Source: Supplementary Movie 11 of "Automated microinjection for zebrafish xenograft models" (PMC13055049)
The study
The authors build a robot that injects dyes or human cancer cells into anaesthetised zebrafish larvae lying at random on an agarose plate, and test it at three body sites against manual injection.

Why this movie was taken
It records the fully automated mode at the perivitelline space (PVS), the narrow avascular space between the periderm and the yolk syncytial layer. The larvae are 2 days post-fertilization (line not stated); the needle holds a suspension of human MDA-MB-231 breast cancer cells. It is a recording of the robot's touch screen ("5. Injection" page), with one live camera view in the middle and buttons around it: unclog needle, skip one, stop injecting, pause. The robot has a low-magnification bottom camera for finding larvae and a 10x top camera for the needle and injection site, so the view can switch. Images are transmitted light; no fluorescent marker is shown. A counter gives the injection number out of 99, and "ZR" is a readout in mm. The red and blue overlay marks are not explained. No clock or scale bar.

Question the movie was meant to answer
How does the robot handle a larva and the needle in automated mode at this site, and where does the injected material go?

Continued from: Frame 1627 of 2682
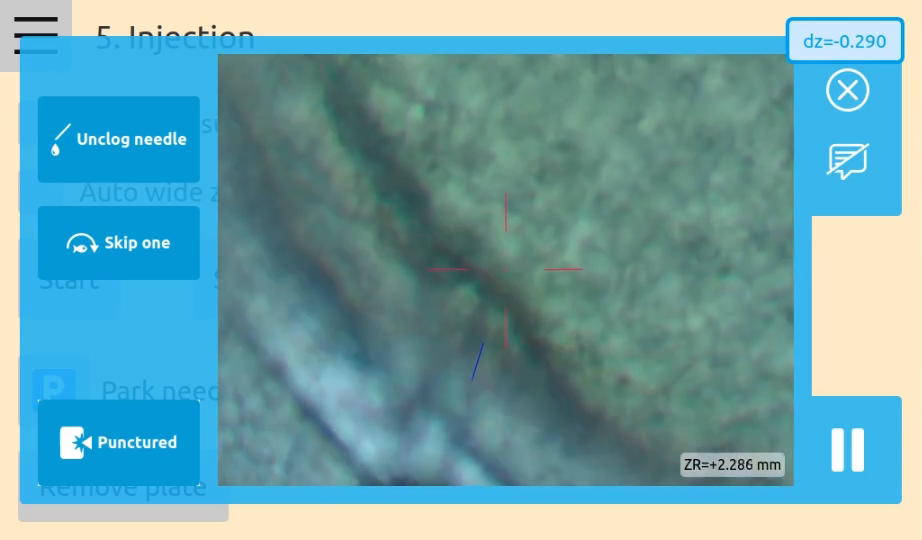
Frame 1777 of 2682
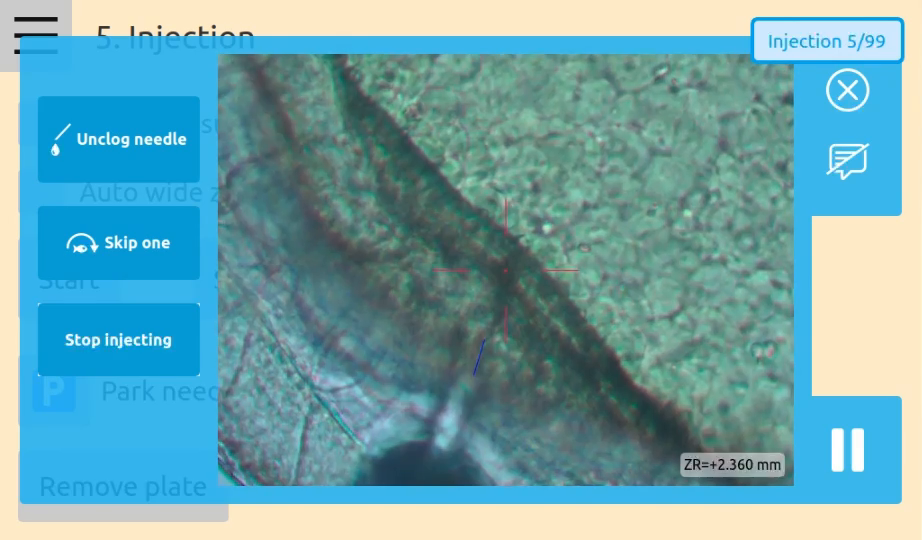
The second larva's perivitelline space is probably filling, which strengthens the case that the slide up the shaft was puncture. "Punctured!" appeared once the needle reached ZR +2.280 mm, though that message is set by the same kind of tissue shift. After the needle rose 0.08 mm to +2.360 mm, as in the first larva, the counter ran from 1 to 5. The yolk margin, which had crossed the cross mark, moved into the yolk in steps with the first three counts and then almost stopped, while the trunk stayed nearly in place. The later pulses therefore displaced little yolk: the suspension may have spread thinly, escaped unseen, or been held back in the needle.

The strip between yolk and trunk widened and became grainier. Here the pocket spreads along the margin on both sides of the needle rather than forming a rounded bulge, perhaps because fluid peels the loosely joined layers apart.

The yolk edge remains continuous without visible leakage, so the yolk syncytial layer is probably displaced, not pierced. A polygonal network over the yolk may be periderm borders or yolk globules. The grain could include MDA-MB-231 cells, but none is individually resolved. The dark disc persists, so the skin or fluid film is probably still indented around the shaft.

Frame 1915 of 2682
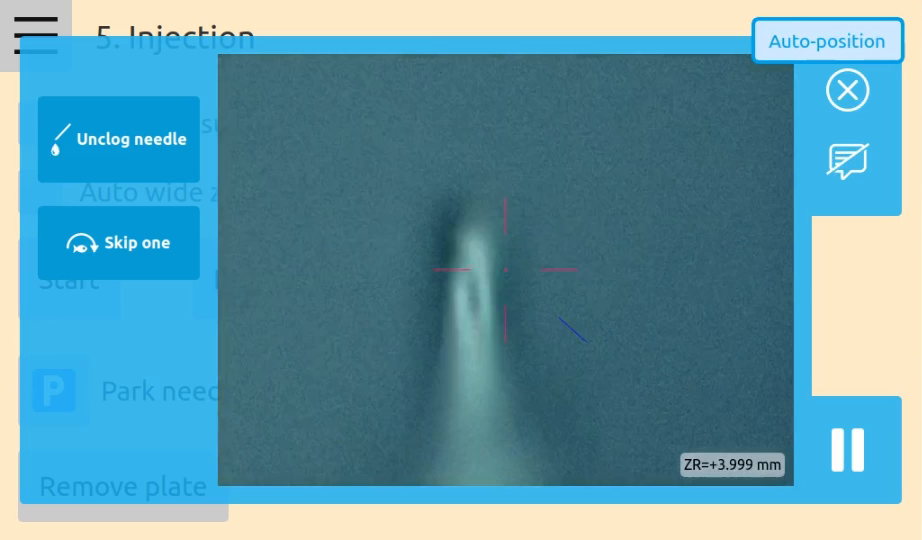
The second larva has left the field after dosing, so this interval cannot tell us whether its periderm resealed or whether its widened perivitelline space held the suspension. Withdrawal is again not shown. The view went black, then showed the needle tip over an empty background with a "ZL" readout near +20 to +25 mm, and then a dark overview with small round shapes. ZL probably belongs to the left plate holder, where this robot checks droplets in calibration wells, so this may be a needle check between animals; no larva is involved.

Back on the right side, the first views held only fluid outlines and debris. Then another larva came into view, lying still in its own fluid film with head, pale yolk and straight tail recognisable, and an empty-looking film beside it. Its film outline and neighbour differ from those of both earlier targets, so it is probably a new animal.

In "Auto-position" the needle is seen first at one angle and then at another over an empty background, probably rotating to suit this larva, with no obvious host tissue hanging from it. An elongated dark core inside could be clumped MDA-MB-231 cells, air or just the lumen. These adherent cells tend to settle and aggregate in suspension, so five counts in each larva need not mean equal cell doses.

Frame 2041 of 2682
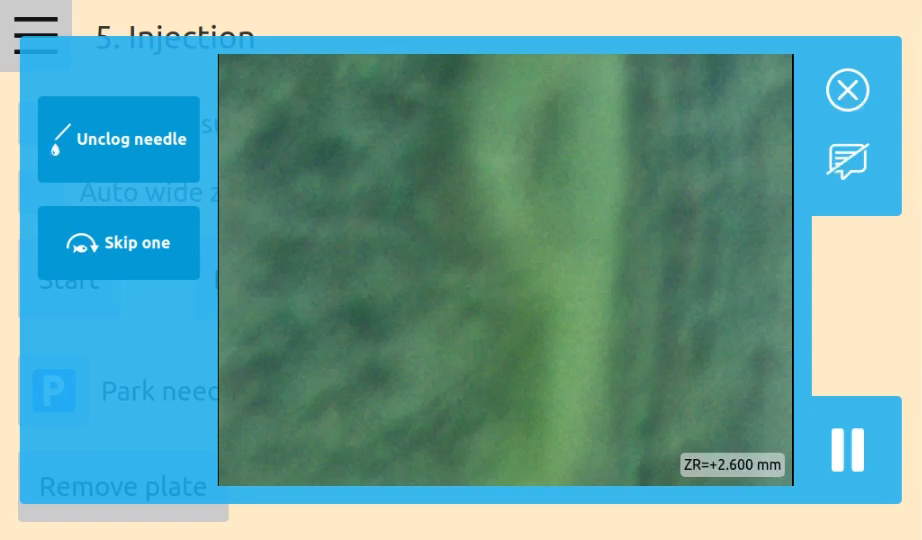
A third larva, probably not one of the earlier two, now lies under the camera, and it appears to be still and undisturbed while the robot focuses down through it. Granular yolk gained detail near ZR +2.74 mm. The yolk-trunk margin was crispest near +2.66 and had blurred by +2.60, where faint longitudinal trunk striations remained. The yolk border lay progressively nearer the trunk at deeper focus, as expected of a domed yolk resting against the body. No needle is in view, so these changes do not show tissue responding to load.

The margin carries a smooth, rounded lobe that projects over or into the yolk, with a darker interior. The first larva had a similar lobe at the same margin before it was injected, so this is probably normal anatomy, such as a pectoral fin bud or gut-associated tissue, rather than a pocket from earlier dosing. A bulge alone is therefore weak evidence of injection; the first larva's stepwise bulging at fixed focus, in time with the counts, remains the stronger sign. I see no yolk leakage or released cells.

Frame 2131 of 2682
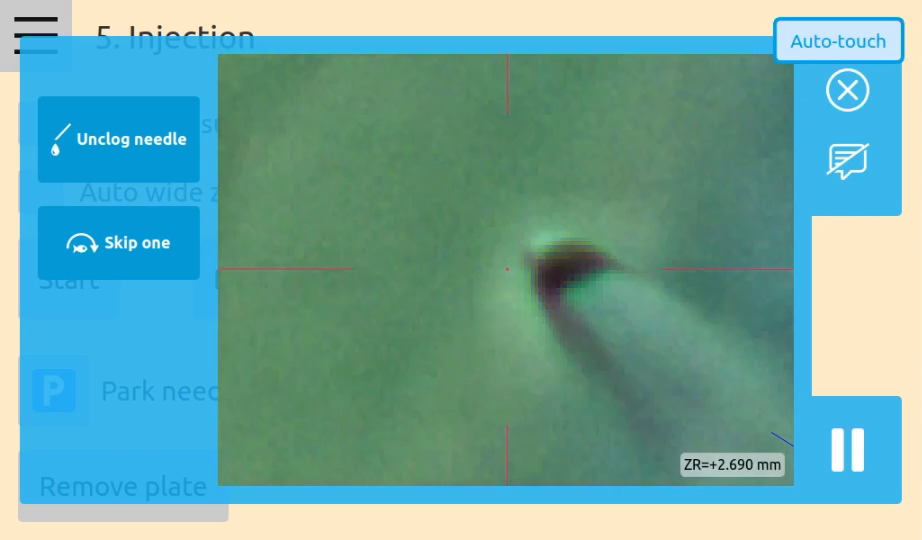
The larva is still intact and is being lined up for injection at its yolk-trunk margin, with no sign of touch or cell release. Granular yolk narrows tailward beside trunk crossed by oblique muscle boundaries. Yolk, trunk and the rounded lobe shifted together along the body axis past the stationary needle shadow, so the plate probably moved, leaving the target on the border strip just tailward of the lobe.

The lobe sits well back on the yolk, so my earlier pectoral fin bud suggestion now looks less likely; gut-associated tissue fits better, and the uninjected first larva's matching lobe argues against a pocket of suspension. Fine lines cross the yolk where it narrows, perhaps shallow surface folds. Along the ventral side, a thin transparent layer stands off the yolk: possibly fin fold, or periderm over a naturally wider perivitelline space.

During "Auto-touch", the sharp tip lies over blurred tissue at ZR +2.690 mm, probably still above the skin. Its dark end alone cannot reveal loaded cells.

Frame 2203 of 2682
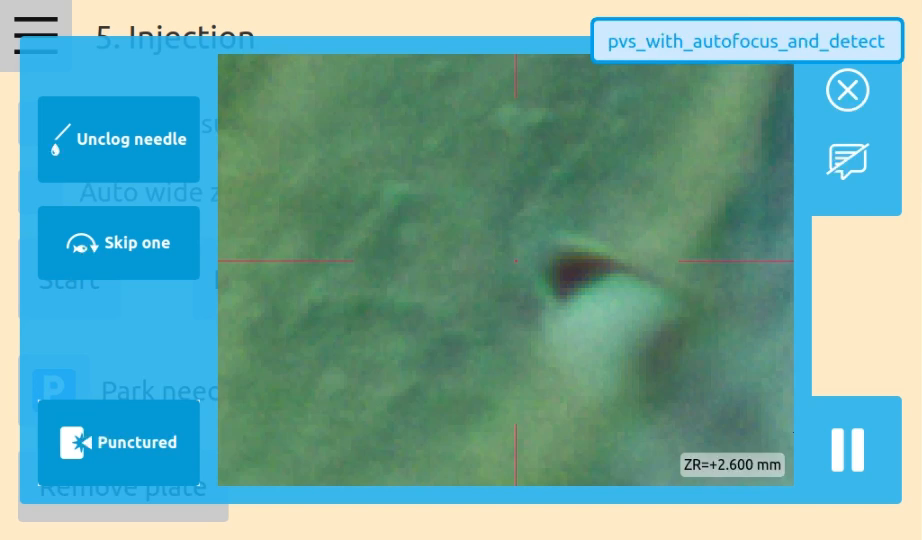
The needle has probably just touched this larva's wet surface, but nothing yet shows that the periderm has given way. As ZR fell in steps from +2.690 to +2.600 mm, a pale oblique band and yolk texture gradually emerged beneath an unchanged tip, consistent with approach to the yolk-trunk border.

With the readout still at +2.600 mm, the shaft outline then dissolved just behind the tip into a rounded shadow, while the yolk surface sharpened and the band shifted slightly trunkward. A fluid film wicking up the glass could do this, because glass loses contrast when wetted and the meniscus bends light; the periderm may also be dimpling slightly. A small refocus or realignment is an alternative, since the tip moved slightly relative to the cross too. The same change came before the steady descent in the first larva.

Tissue has since held still, without recoil, yolk leakage, perivitelline swelling or visible cell release, so "Punctured" again does not prove entry.

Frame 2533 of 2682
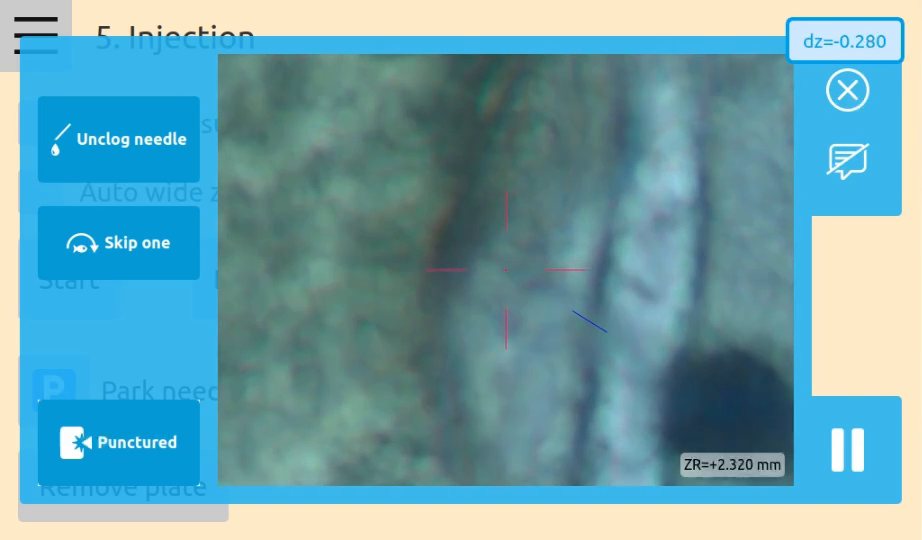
The third larva is probably still bending under the needle rather than giving way. As dz went from -0.010 to -0.280 mm (ZR +2.590 to +2.320), a dark disc that began around the needle's end moved back along the shaft and grew, consistent with a deepening dimple in skin and fluid film. Early on, fine lines fanned from the contact and the strip's border kinked there, suggesting the elastic periderm was being tensioned, though some lines may be muscle fibres.

The focus meanwhile sank through the trunk: oblique muscle boundaries gave way to a pale longitudinal band with dark edges, probably the deeper notochord. The yolk margin straightened and, with the band, drifted gradually shaftward, which focus alone would not easily produce; the body is probably rolling or flattening.

The earlier larvae sprang back at dz readings of -0.260 and -0.280. This one has now reached the deeper of those without clear recoil, so its skin may be about to yield, or be slightly tougher or more obliquely loaded; quiet entry cannot be excluded. No yolk leakage, pocket or released cells are visible.

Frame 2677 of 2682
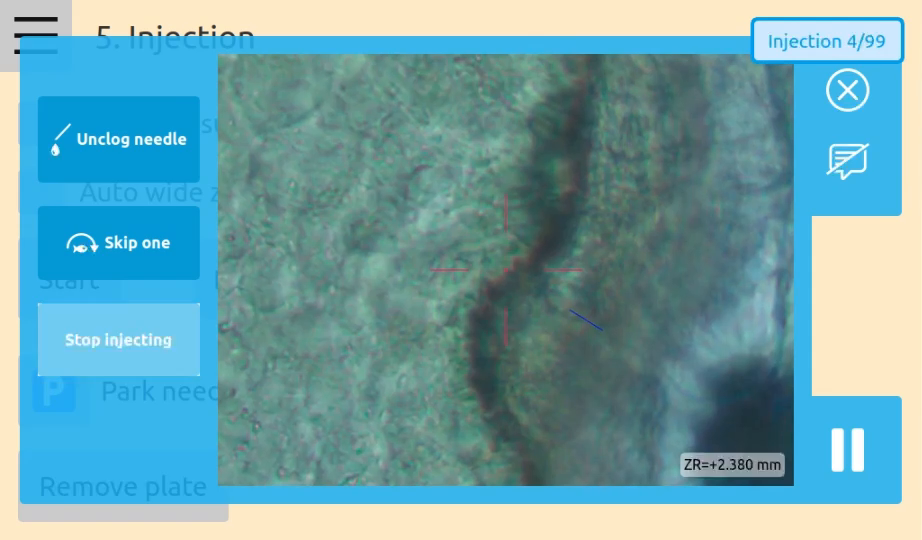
The third larva's skin has probably given way, and the suspension is now swelling its perivitelline space. While the needle went down only another 20 µm (ZR +2.320 to +2.300 mm, dz -0.280 to -0.300), the yolk margin slid past the cross toward the shaft over about 35 frames, and "Punctured!" appeared. This was slower and more staged than the recoil of the first two larvae, as if the skin slipped up the needle or tore gradually, so rolling is harder to exclude here. The message responds to tissue shift and does not settle it.

The needle then rose 0.08 mm, leaving a step in the yolk margin at the needle line, perhaps tissue tugged by the tip. With ZR held at +2.380 mm, the margin bowed into the yolk in steps with counts 1 to 4, mostly on the tailward side of that line, while the headward side moved about a quarter as far; the steps became smaller at the later counts. Local pressure on a compliant yolk explains this better than refocusing or whole-body movement. The edge stays continuous, without visible leakage, so the yolk syncytial layer is probably displaced and intact.

"Stop injecting" has just lit at count 4, one fewer than in the earlier larvae, as if dosing is judged by eye. Grain in the pocket may include MDA-MB-231 cells, but none is individually resolved, and retention and resealing remain untested.

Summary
Each larva's periderm behaves as an elastic skin over a soft yolk and trunk: it bends under the needle, probably gives way, and the loosely joined layers beneath then part under injected fluid. No clock is shown, so times are frame numbers. The robot found a larva, focused on the yolk-trunk border and lowered the needle (first larva by 439, second by 1285, third by 2203).

The body then flattened or rolled during about 0.26–0.28 mm of descent. The yolk margin recoiled abruptly near 761 and 1621–1626, and slid more slowly, in stages, from 2536 to 2566; all fit puncture. After the needle rose 0.08 mm in each case, the margin moved into the yolk in steps with the counts (by 937, 1777 and 2677), so the perivitelline space was probably filling in pulses. The yolk edge stayed continuous without visible leakage. Needle withdrawal and wound closure were not seen. The third larva, seen in its own film by 1901, is probably a new animal.

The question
The movie answers the question partly. The handling is clear: the plate appears to move the still larva under the needle, which is rotated to suit it, descends, pushes through elastic resistance, retracts slightly and doses (277–937, repeated at 1285–1777 and 2131–2677). "Stop injecting" lit at count 5 in the first larva and 4 in the third, which fits the study's description that a user ends the dose.

The destination is inferred. Displacement of the yolk margin at fixed ZR, in time with the counts and with an unbroken yolk edge, favours the perivitelline space over the yolk. The study's semi-automatic movie at this site (Movie 12) shows a similar pocket growing during labelled injection pulses, and its reconstruction after such an injection (Movie 13) shows a fluorescent patch at the edge of the yolk, but these are other larvae. Here the top view cannot resolve the depth of the tip, and no MDA-MB-231 cell is individually identifiable, so cell delivery, number and retention remain unproven. The "Punctured" button shows nothing about entry, because it appears before loading (421). The later "Punctured!" message follows the tissue shift in all three larvae, but the robot detects puncture from such shifts, so it is not independent.

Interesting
1. The skin yielded after similar descents, about 0.26–0.28 mm, abruptly in two larvae and gradually in the third. This could reflect a shared failure strain of the periderm, with substantial compression of the body beforehand. Confidence is moderate, because rolling may contribute. Side-view imaging with a force sensor and a membrane-labelled periderm would test it; heartbeat and trunk blood flow would reveal any harm.

2. Fluid made a rounded bulge, mostly tailward of the needle, in the first and third larvae, but spread along the margin in the second. Local adhesion between layers, or tip depth, may steer where cells settle. Confidence is moderate for the shapes and low for the cause. Co-injecting fluorescent dextran and labelled cells, with confocal sections of a labelled yolk syncytial layer, would separate these.

3. Equal counts did not move the yolk equally: the first larva's margin stepped through all five, the second's almost stopped after three, and the third's steps shrank. Spreading, an unseen leak, a stiffening pocket or a partly blocked needle could explain this. Dark inclusions in the raised needle (by 1033, 1915) might be clumped cells, but air, debris or lumen optics fit too. Confidence is moderate for the steps and low for the cause. Labelled cells could be counted per pulse in oil droplets and in larvae straight after injection.

